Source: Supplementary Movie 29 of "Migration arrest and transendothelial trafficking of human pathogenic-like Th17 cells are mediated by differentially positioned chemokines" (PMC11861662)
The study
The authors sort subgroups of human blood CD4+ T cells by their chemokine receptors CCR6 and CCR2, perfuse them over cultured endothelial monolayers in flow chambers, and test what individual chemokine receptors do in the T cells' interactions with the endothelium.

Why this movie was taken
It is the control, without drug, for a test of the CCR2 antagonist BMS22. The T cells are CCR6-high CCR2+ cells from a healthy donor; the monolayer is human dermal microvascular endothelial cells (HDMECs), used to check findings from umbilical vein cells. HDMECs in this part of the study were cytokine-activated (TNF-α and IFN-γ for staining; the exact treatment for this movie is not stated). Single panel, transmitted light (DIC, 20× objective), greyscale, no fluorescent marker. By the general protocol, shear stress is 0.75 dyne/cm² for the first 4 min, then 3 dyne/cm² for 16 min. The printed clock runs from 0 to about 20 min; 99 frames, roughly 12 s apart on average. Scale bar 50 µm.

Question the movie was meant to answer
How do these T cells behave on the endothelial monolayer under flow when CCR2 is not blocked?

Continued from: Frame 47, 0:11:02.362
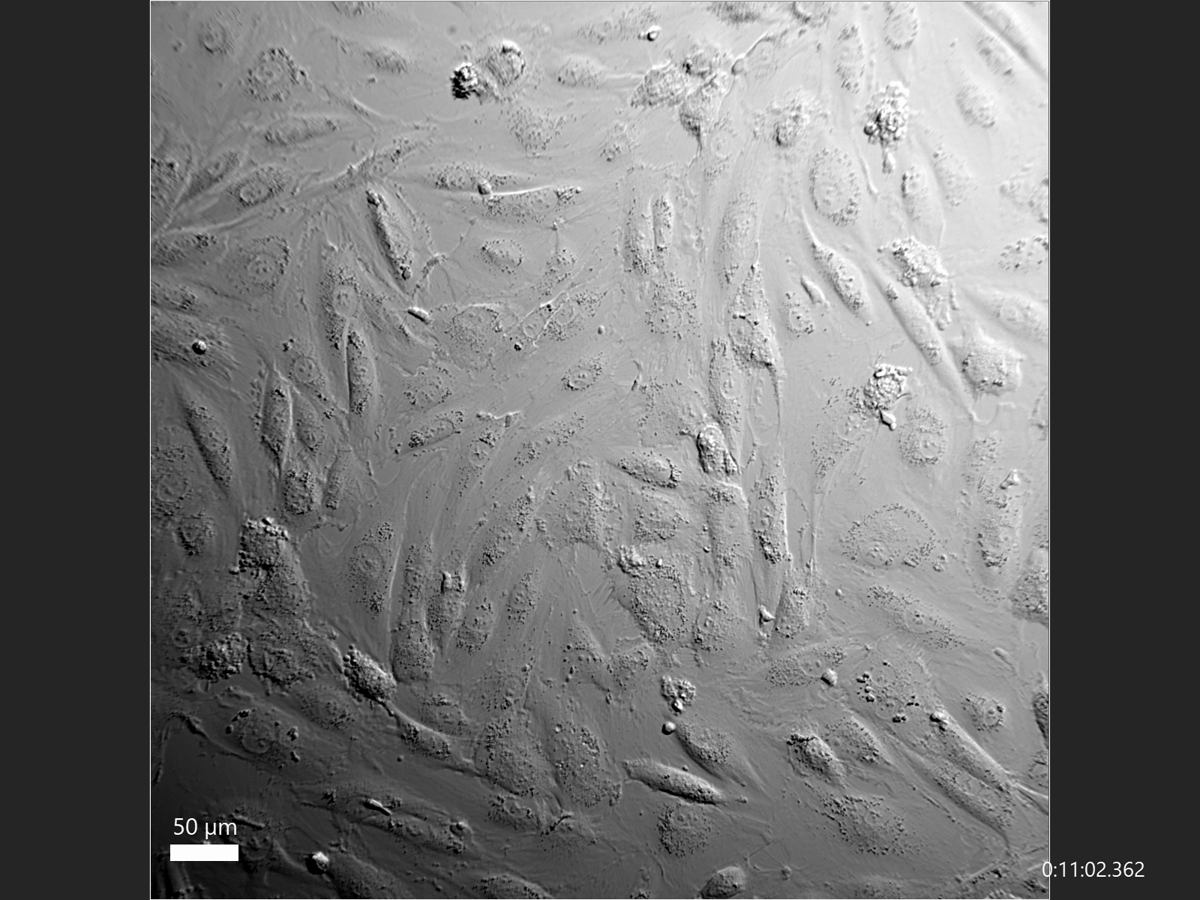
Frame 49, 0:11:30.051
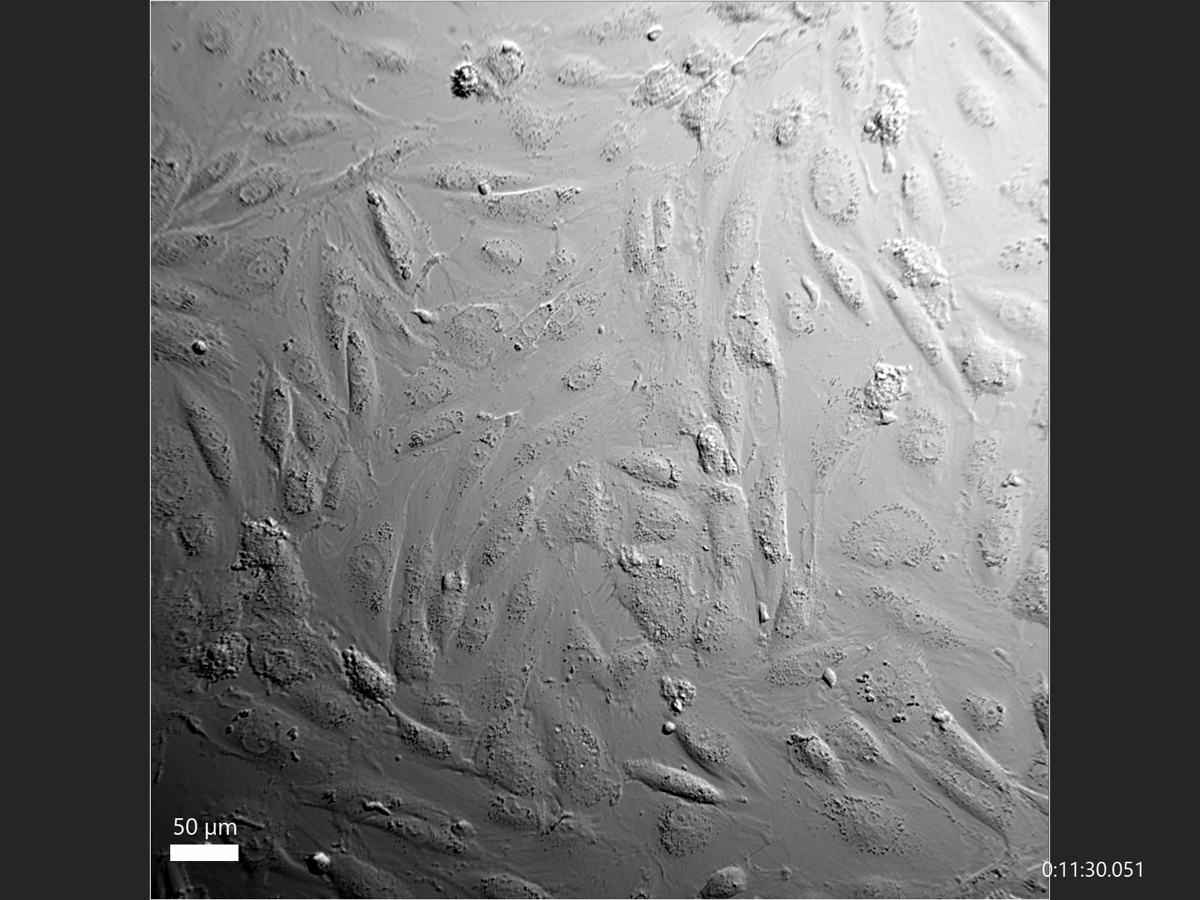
The arrested T cells keep reshaping on the endothelium with little net travel, as expected if actin keeps rebuilding their edges while integrin bonds, probably, resist the flow. The elongated cell left of centre, still slim at 11:16, becomes shorter and broader by 11:30, with a rounded body and a narrow end. Its centre edges only about 5 µm rightward, continuing its earlier slow advance against the rolling direction. This looks like one contraction step of a crawling cycle, though so small a shift could be mostly shape change.

A T cell on a spindle-shaped endothelial cell in the lower left-centre draws in its two-horned outline and becomes compact. The spindle right of centre curves without clearly advancing, and the cell near the right edge pushes out new lobes. Shape change therefore does not mean release here.

Several round cells remain fixed, and I see no convincing new arrest, detachment or rolling. The cell that is probably crossing, left of centre near the bottom, still shows its bright cap above a flat rim; no other entry begins in these 28 s.

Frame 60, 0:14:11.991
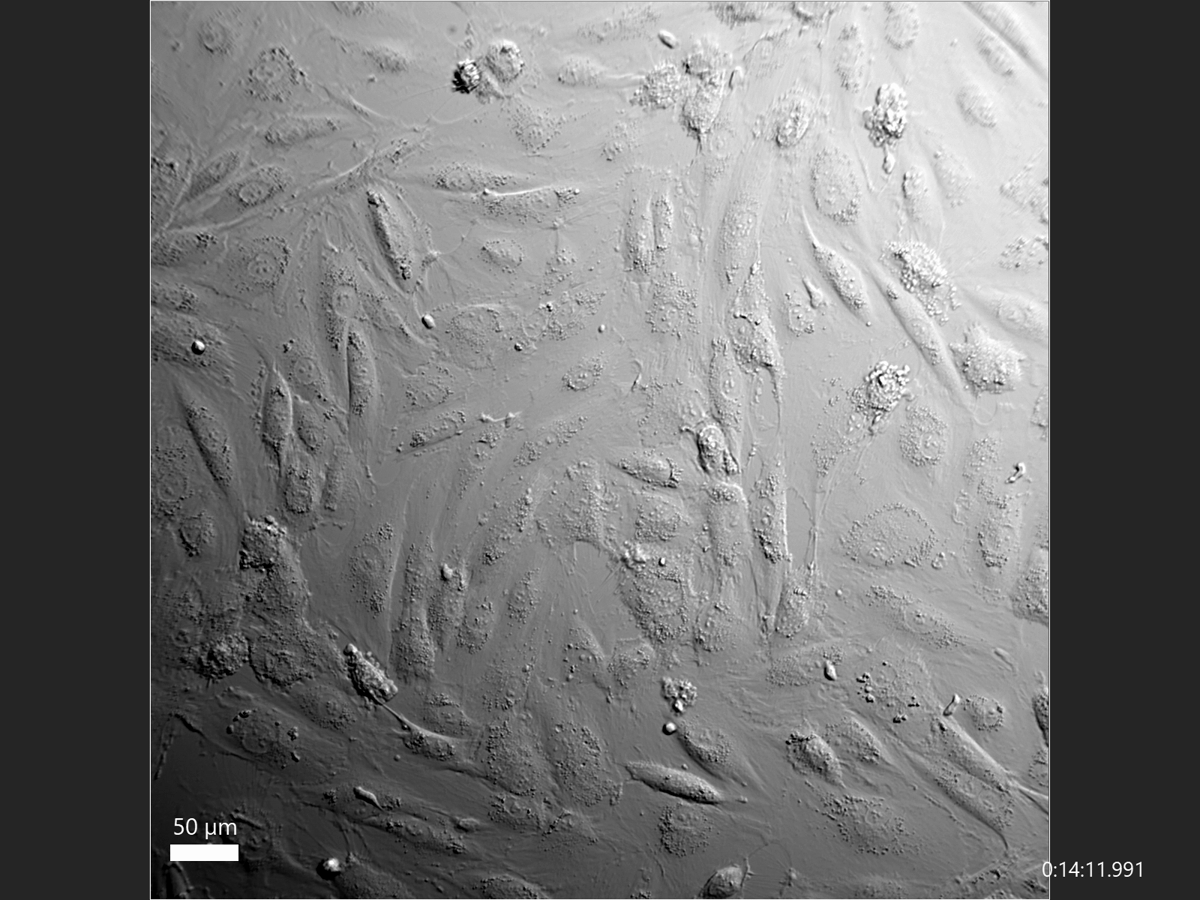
Transmigration is now the main event among some attached T cells, while others keep crawling. The T cell held since about 2 min on the spindle-shaped endothelial cell at upper left, where two endothelial cells meet, shrinks without moving from about 12:14; by 14:11 only a small remnant of its relief is left. A second, having reached the border at the tip of a long endothelial spindle right of centre, rounds up and vanishes between 13:27 and 14:11. Left of centre near the bottom, the partly hidden cell loses its bright cap and becomes one flat, low body. Fixed round T cells and the surrounding endothelium keep their contrast, which argues against focus, and the gradual fading argues against detachment. The first two probably pass between endothelial cells.

On top, a cell near the top edge elongates and shifts about 8 µm rightward, against the earlier rolling direction. Another, beside the lower-right spindle-shaped endothelial cell, stretches and advances similarly. The formerly two-horned cell moves about 8 µm upward, across the flow. Such differing paths favour actin-driven movement over drag. The cell left of centre rounds up without letting go. The T cell below the lumpy body on the right can no longer be made out; its fate is unclear.

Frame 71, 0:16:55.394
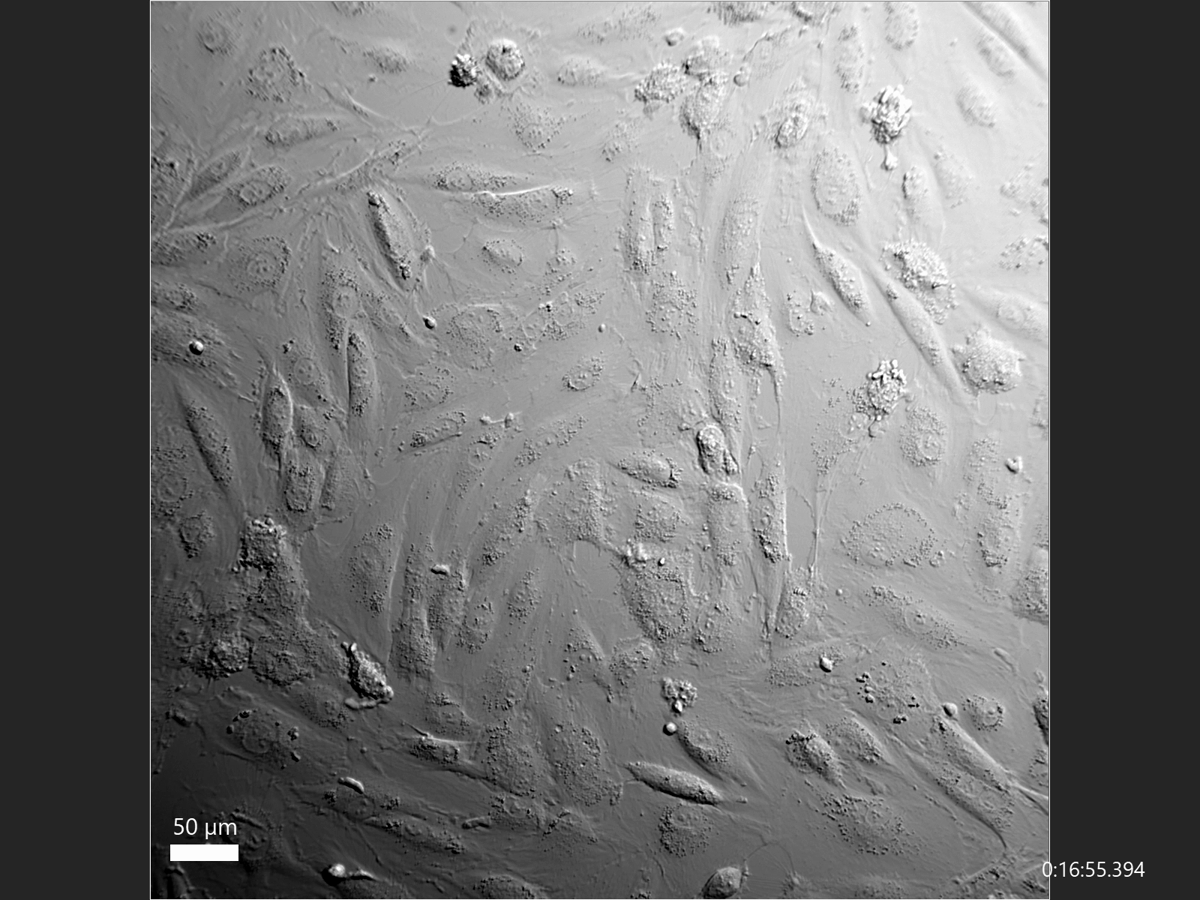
At least one T cell that has crossed is now probably crawling beneath the endothelium. The flat body left of centre near the bottom stretches to about 20 µm and begins to slide rightward, with low, dark-edged relief quite unlike the bright cells on top. At the upper-left endothelial border, the last trace of the sinking T cell merges with the border by about 15:11, leaving no cell above it. The spindle right of centre spreads into a broad, shallow, lobed sheet, as in early entry.

Other T cells remain on top. The formerly two-horned cell extends leftward and shifts about 5 µm, partly downstream, so drag may help. The cell left of centre stays compact and in place, attached but not crawling. The body near the lower left that arrived late gains a tail-like extension. The cells at the right edge and beside the lower-right endothelial spindle become more compact but stay attached.

A lumpy endothelial body at lower left is tethered to its neighbour by a thin process, which thins and breaks at about 15:56; its remnants then shorten toward both cells. Contractile tension, probably in a stressed cell, would explain this, and nothing ties it to T cells.

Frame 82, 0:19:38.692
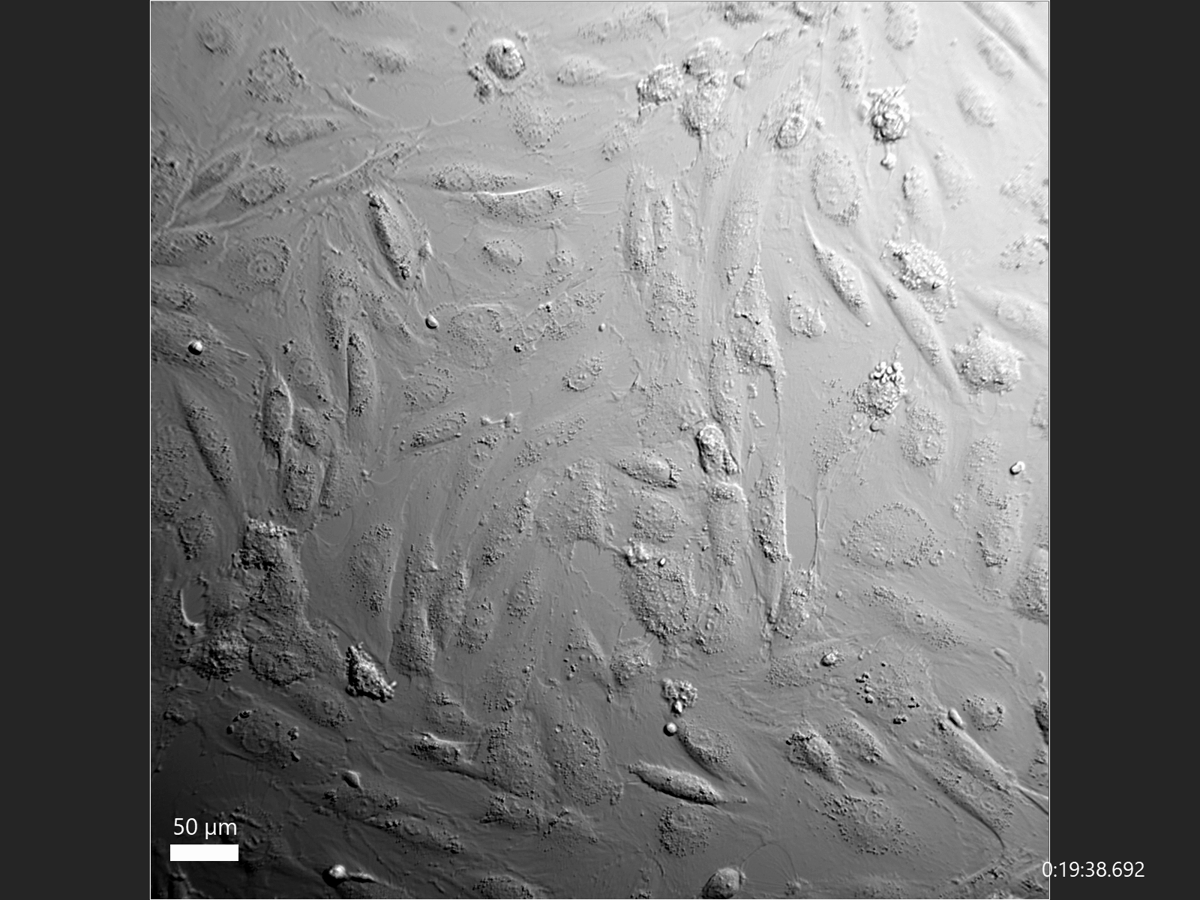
A second group of T cells is now probably entering beneath the endothelium, late in the run when shear is presumably still 3 dyne/cm². The cell near the top edge, raised at 18:24, becomes within 45 s a broad, faint outline with about a third of its former contrast, displaced about 10 µm. The formerly two-horned cell shrinks from about 18:39 to a small, pointed remnant, with a faint flat outline spreading beside it. The flat cell right of centre slides to its granular neighbour and remains only as a shallow, lobed rim there. Focus and nearby round T cells do not change, so these are changes in the cells. The flat body left of centre near the bottom keeps sliding rightward, reaching granular endothelium, as if under the sheet.

The cell left of centre stays bright, compact and fixed. The T cell beside the lower-right endothelial spindle elongates and edges a few micrometres along it.

The sheet itself opens: at the left edge a hooked endothelial margin lifts from 18:39 around a growing smooth gap. A dark, lumpy body near the top leaves between 17:25 and 17:54, probably a dying cell or debris. These fates describe unblocked behaviour; CCR2's part needs the BMS22 comparison.

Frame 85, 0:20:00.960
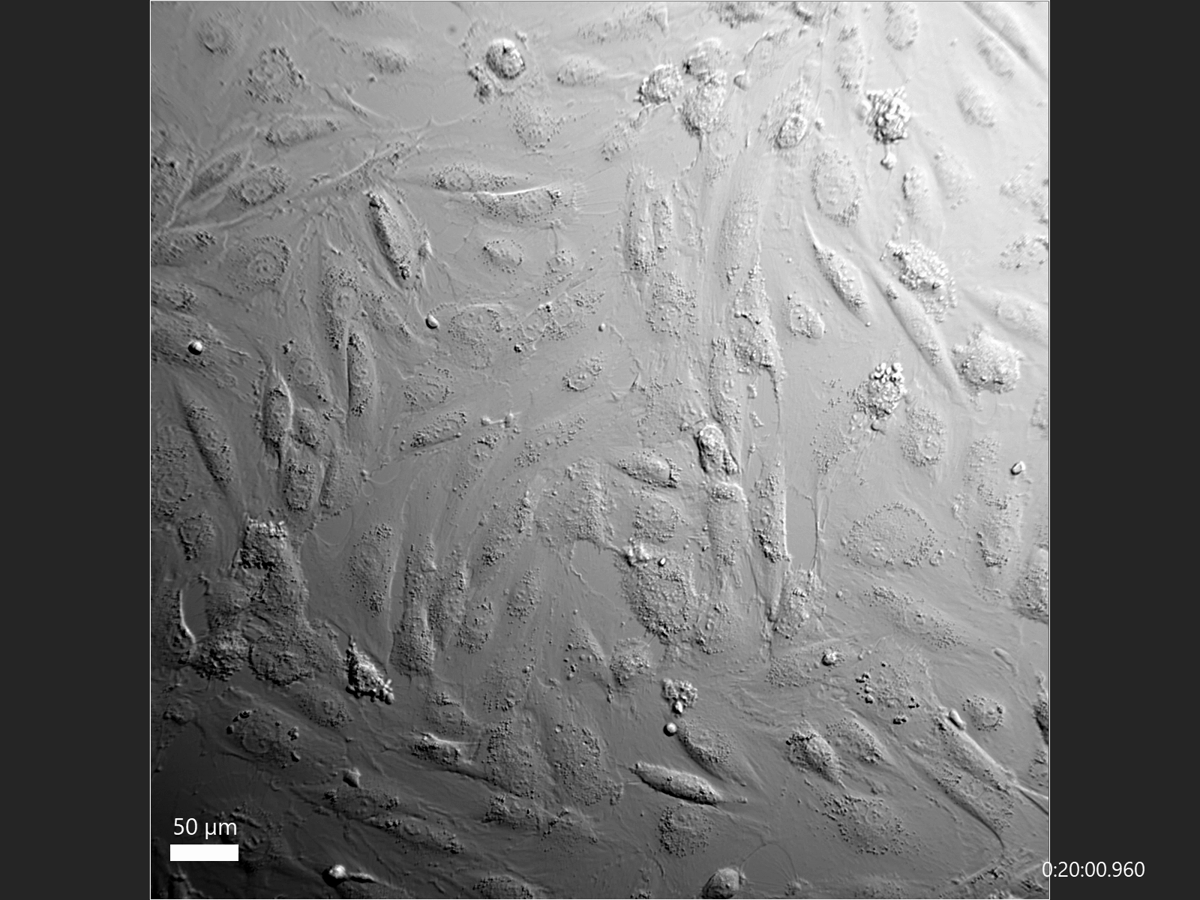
A gap in the endothelial sheet widens over these 22 s, while the T cells change little. At the left edge, the hooked margin becomes a longer, raised rim by 19:53, and the smooth area it borders lengthens from about 35 to 50 µm, crossed by fine strands. These resemble retraction fibres, as when actomyosin tension outweighs local adhesion. Nearby, a lumpy, probably dying cell draws its upper end into a point. No T cell is clearly involved, so stress or sustained shear are possible causes.

The formerly two-horned T cell shrinks a little more without travelling, leaving a small remnant beside its flat outline, so its passage beneath the endothelium is probably nearly complete. The cell near the top edge stays flat and faint. On top, the cell left of centre, several round cells and the one beside the lower-right endothelial spindle stay put.

With CCR2 unblocked, durable arrest is well supported at 20 min; only some cells crawl, and several have probably crossed, although DIC alone does not show a cell's depth.

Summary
Activated endothelium normally captures flowing T cells with adhesion molecules. Chemokine signals then switch on T-cell integrins for arrest, spreading, crawling and sometimes passage beneath the sheet. Here the dermal monolayer is almost free of T cells at 0:00. Within about 45 s, CCR6-high CCR2+ cells contact it; most contacts are brief, but about ten cells are firmly held by 3:11. By 4:09 free cells smear into streaks, matching the programmed shear increase. Many arrested cells withstand it, while a few others roll leftward at about 1 to 8 µm/s until about 6:30. Held cells flatten and polarise at different times and crawl slowly, pausing and reshaping without release. From about 7 min, several lose their raised relief step by step while nearby round T cells and the endothelium keep theirs: probable transmigration, in at least six cells. One then slides on as a flat body. Others stay on top to 20:00. Meanwhile several endothelial cells become lumpy, and a gap opens at the left edge.

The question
With CCR2 unblocked, these T cells make brief contacts, arrest firmly, resist the higher shear, crawl in some cases and probably transmigrate. Arrest and shear resistance are clear: compare 0:00, 3:11 and 4:24 with 20:00. Transmigration is strongly supported in three: a cell left of centre near the bottom (7:33 to 14:11, then sliding rightward), one at an upper-left endothelial border (12:14 to 15:11) and one near the top edge (18:24 to 19:09). Stepwise darkening in DIC was the criterion, backed by confocal imaging, in closely related work with human CCR2+ T cells (PMC5869018); depth was not imaged here. One movie cannot assign any step to CCR2. T cells also arrest in the companion BMS22 movie, so the test is how many arrested cells cross, which needs counts over several runs.

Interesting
1. Many crawling T cells move against the inferred flow. The cell left of centre moves about 35 µm rightward between 4:24 and 20:00, and the right-edge cell about 45 µm up and rightward over the run, while rolling cells move leftward; at least one lower-left cell instead crawls more than 50 µm leftward. In other work, CD4+ T cells on umbilical vein endothelium go upstream through LFA-1 and ICAM-1, and upstream crawlers cross faster (PMC6527389). Reversing flow and blocking LFA-1 or VLA-4 would test it.

2. Arrested cells differ widely in fate. One beside a lumpy body in the lower centre stays round from 3:11 to 20:00, while the cell on the lower-left spindle arrests by 0:44 yet sinks only after 18:39. Arrest and crossing may need different signals, or some cells may be unhealthy. Calcium and viability reporters with local chemokine staining could separate these.

3. Endothelial cells become lumpy or retract, leaving a curved margin near the centre by 14:11 and a widening gap at the left edge from 18:39. Lumpy cells also occur in the BMS22 movie, so CCR2 signalling is not obviously required. Cytokine stress or shear could do this; T-cell-free flow controls, a caspase reporter and VE-cadherin imaging would test them.

